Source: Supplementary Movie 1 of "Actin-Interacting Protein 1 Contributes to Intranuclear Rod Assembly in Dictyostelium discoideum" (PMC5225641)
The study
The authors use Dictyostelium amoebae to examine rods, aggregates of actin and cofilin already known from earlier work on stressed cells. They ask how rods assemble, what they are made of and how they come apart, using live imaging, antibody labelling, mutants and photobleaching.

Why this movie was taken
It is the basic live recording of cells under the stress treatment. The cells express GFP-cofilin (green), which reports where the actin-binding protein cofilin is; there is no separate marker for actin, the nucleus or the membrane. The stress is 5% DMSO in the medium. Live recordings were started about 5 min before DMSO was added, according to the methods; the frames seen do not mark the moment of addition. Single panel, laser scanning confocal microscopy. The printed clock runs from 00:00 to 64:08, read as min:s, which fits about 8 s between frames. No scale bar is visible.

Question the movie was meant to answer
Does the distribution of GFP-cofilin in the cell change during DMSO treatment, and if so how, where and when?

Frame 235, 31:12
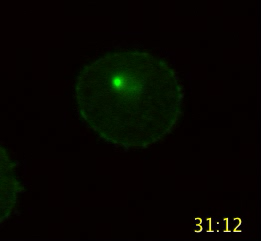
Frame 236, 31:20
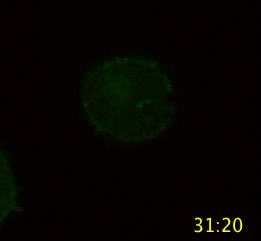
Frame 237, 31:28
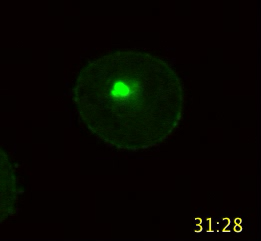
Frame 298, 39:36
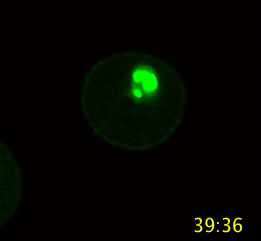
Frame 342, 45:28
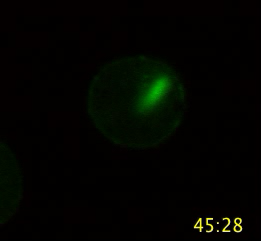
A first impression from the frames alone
One thin rod stays apart from the thick clump for over half an hour without merging. A single slim rod, or a dot of matching width when it seems to be end-on, lies beside the thick clump at 27:28, 36:32, 39:36, 42:08, 43:52, 47:36, 51:12, 53:52, 60:32 and 64:08, usually across a narrow gap. Neighbouring rods have meanwhile become a broad mass. If rods simply joined side by side when close, this one should have been absorbed. Inference: something keeps it apart, for example a membrane, a nucleolus or chromatin between them, attachment to opposite sides of a nucleus, or rigid end-joints that prevent sideways contact. Its identity across focus gaps is assumed, not proven.

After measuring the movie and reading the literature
One rod stays crosswise to the thick clump
In the one stressed amoeba that could be followed, a slim actin-cofilin rod stayed separate from a thick clump of rods for about 26 minutes, turning with it and apparently lying crosswise to it; what holds it apart was not tested.

What could not be tested comes first. This is one live cell in a single optical plane, with no DNA, nucleolus or envelope marker. Why the rod stays apart is therefore untested, and none of the four other movies follows rods over time.

The observation holds. From frame 284 to 482, about 26 min, a slim rod or its end-on dot stays beside the clump. The automatic count was 183 of 199 frames. Checking every mark by eye showed 22 wrong or doubtful choices, leaving 161. The gap became clearer: below half of peak height in 6 of 60 frames at 284-343, and in 36 of 43 at 440-482. In 11 of 161 frames it was very shallow, and at 391 and 393 the rod tip was not separable from the bar. Between 207 and 284 it could be split off in only 34 of 77 frames, so "over half an hour" is assumed, not shown.

The reader's premise is that a neighbour should be absorbed side by side. The pixels suggest that this rod is not parallel to the main bar. When it is a dot, the clump is 41 px long; when it is long, the clump is 24 px (rho -0.55, n=159; shifted null -0.20 to 0.29). Its axis lies a median 76 degrees from the line to the clump (n=63). Simulated sections of a fixed crosswise rod gave -0.55 and 76 degrees, a free rod -0.04 and 55, a parallel rod +0.41 and 43. Against this, three of six time blocks show little or no anticorrelation (-0.01, -0.15, -0.26); in the last the rod was always a dot. The simulation used shapes that I chose. The crosswise arrangement is likely, not proven.

The rod's greatest projected length hardly changes, 26-28 px. At 378-382 and 433 nearly the whole rod is in view with a gap along it, which speaks against a simple arm of the clump. A joint out of plane, or chromatin in the gap, remains possible; published images show DNA inside hollow rod frames.

The paper says bundles coalesce into one central bar, citing this movie, with 83% of cells in the late stage at 1 h. This cell ends with a bar, a side piece and a separate rod. All six figures were viewed; the late wild-type examples show a compact body, so I do not extend this beyond the one cell. Movie 2 has an outlying rod outside the DNA; Movie 3 has none. This is a modest new case of incomplete compaction, already implied by the paper's counts. What is added is the tracking and the likely geometry.

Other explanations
1. Barrier in the gap (chromatin, nucleolus): about 18%. For: DNA fills hollows beside rods in Figures 1 and 3A. Against: nothing here; it is untested, as glare hides the gap. It could coexist with the geometry.
2. Arm or end joint out of plane: about 13%. For: tip not separable at 391 and 393; shallow gap in 11 of 161. Against: at 378, 380, 382 and 433 the rod shows 25-29 px, nearly its full length, with a gap along it.
3. Cytoplasmic rod outside the nucleus: about 6%. For: the Movie 2 outlier lies outside DNA. Against: turns with the clump. No envelope marker.
4. Different rods in turn: about 3% within 284-482; about 25% for 207-284.
Noise or display artefact is excluded by the deep gaps late in the movie.

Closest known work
Nearest: PMC5225641 (the source, opened). Same: cells, stress, multi-rod frames at early and middle stages and in Aip1-null cells, and incomplete late compaction implied by 83%. Left as new: following one rod for 26 min in a live cell that does not merge, and its likely crosswise arrangement.
PMC12006845 (opened): fly nurse-cell nuclei hold 1 to more than 5 rods; says that joining of small rods into fewer, larger ones still needs a formal test; fixed tissue.
PMC8635511 (opened, passages): cytoplasmic rods in Dictyostelium, less compact without Aip1; not nuclear.
PMC5053997 and PMC2657152 (opened, passages): nuclear rods in mammalian cells; passages returned report no rod that avoids merging.
Fukui 1978 was not found in the open search and not opened.

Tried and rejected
- Repeated frames: none consecutive.
- Automatic choice of the second-largest piece as the rod: wrong or doubtful in 22 of 183; removed, results nearly unchanged (rho -0.54 to -0.55, angle 76 both times).
- Per-block correlation: absent or weak in 3 of 6 blocks.
- Free-rod simulation: selection alone raises the angle to 55, so the angle is weaker evidence (P 0.04) than the length relation (P 0.006), at an assumed 20 independent views.
- Dropping 440-482: rho -0.49.
- Constant centre distance as proof of coupling: rejected.
- Contrast stretch for a nuclear outline or dark body in the gap: hidden by glare.
- Rod width before 284: merges with clump glare, not used.

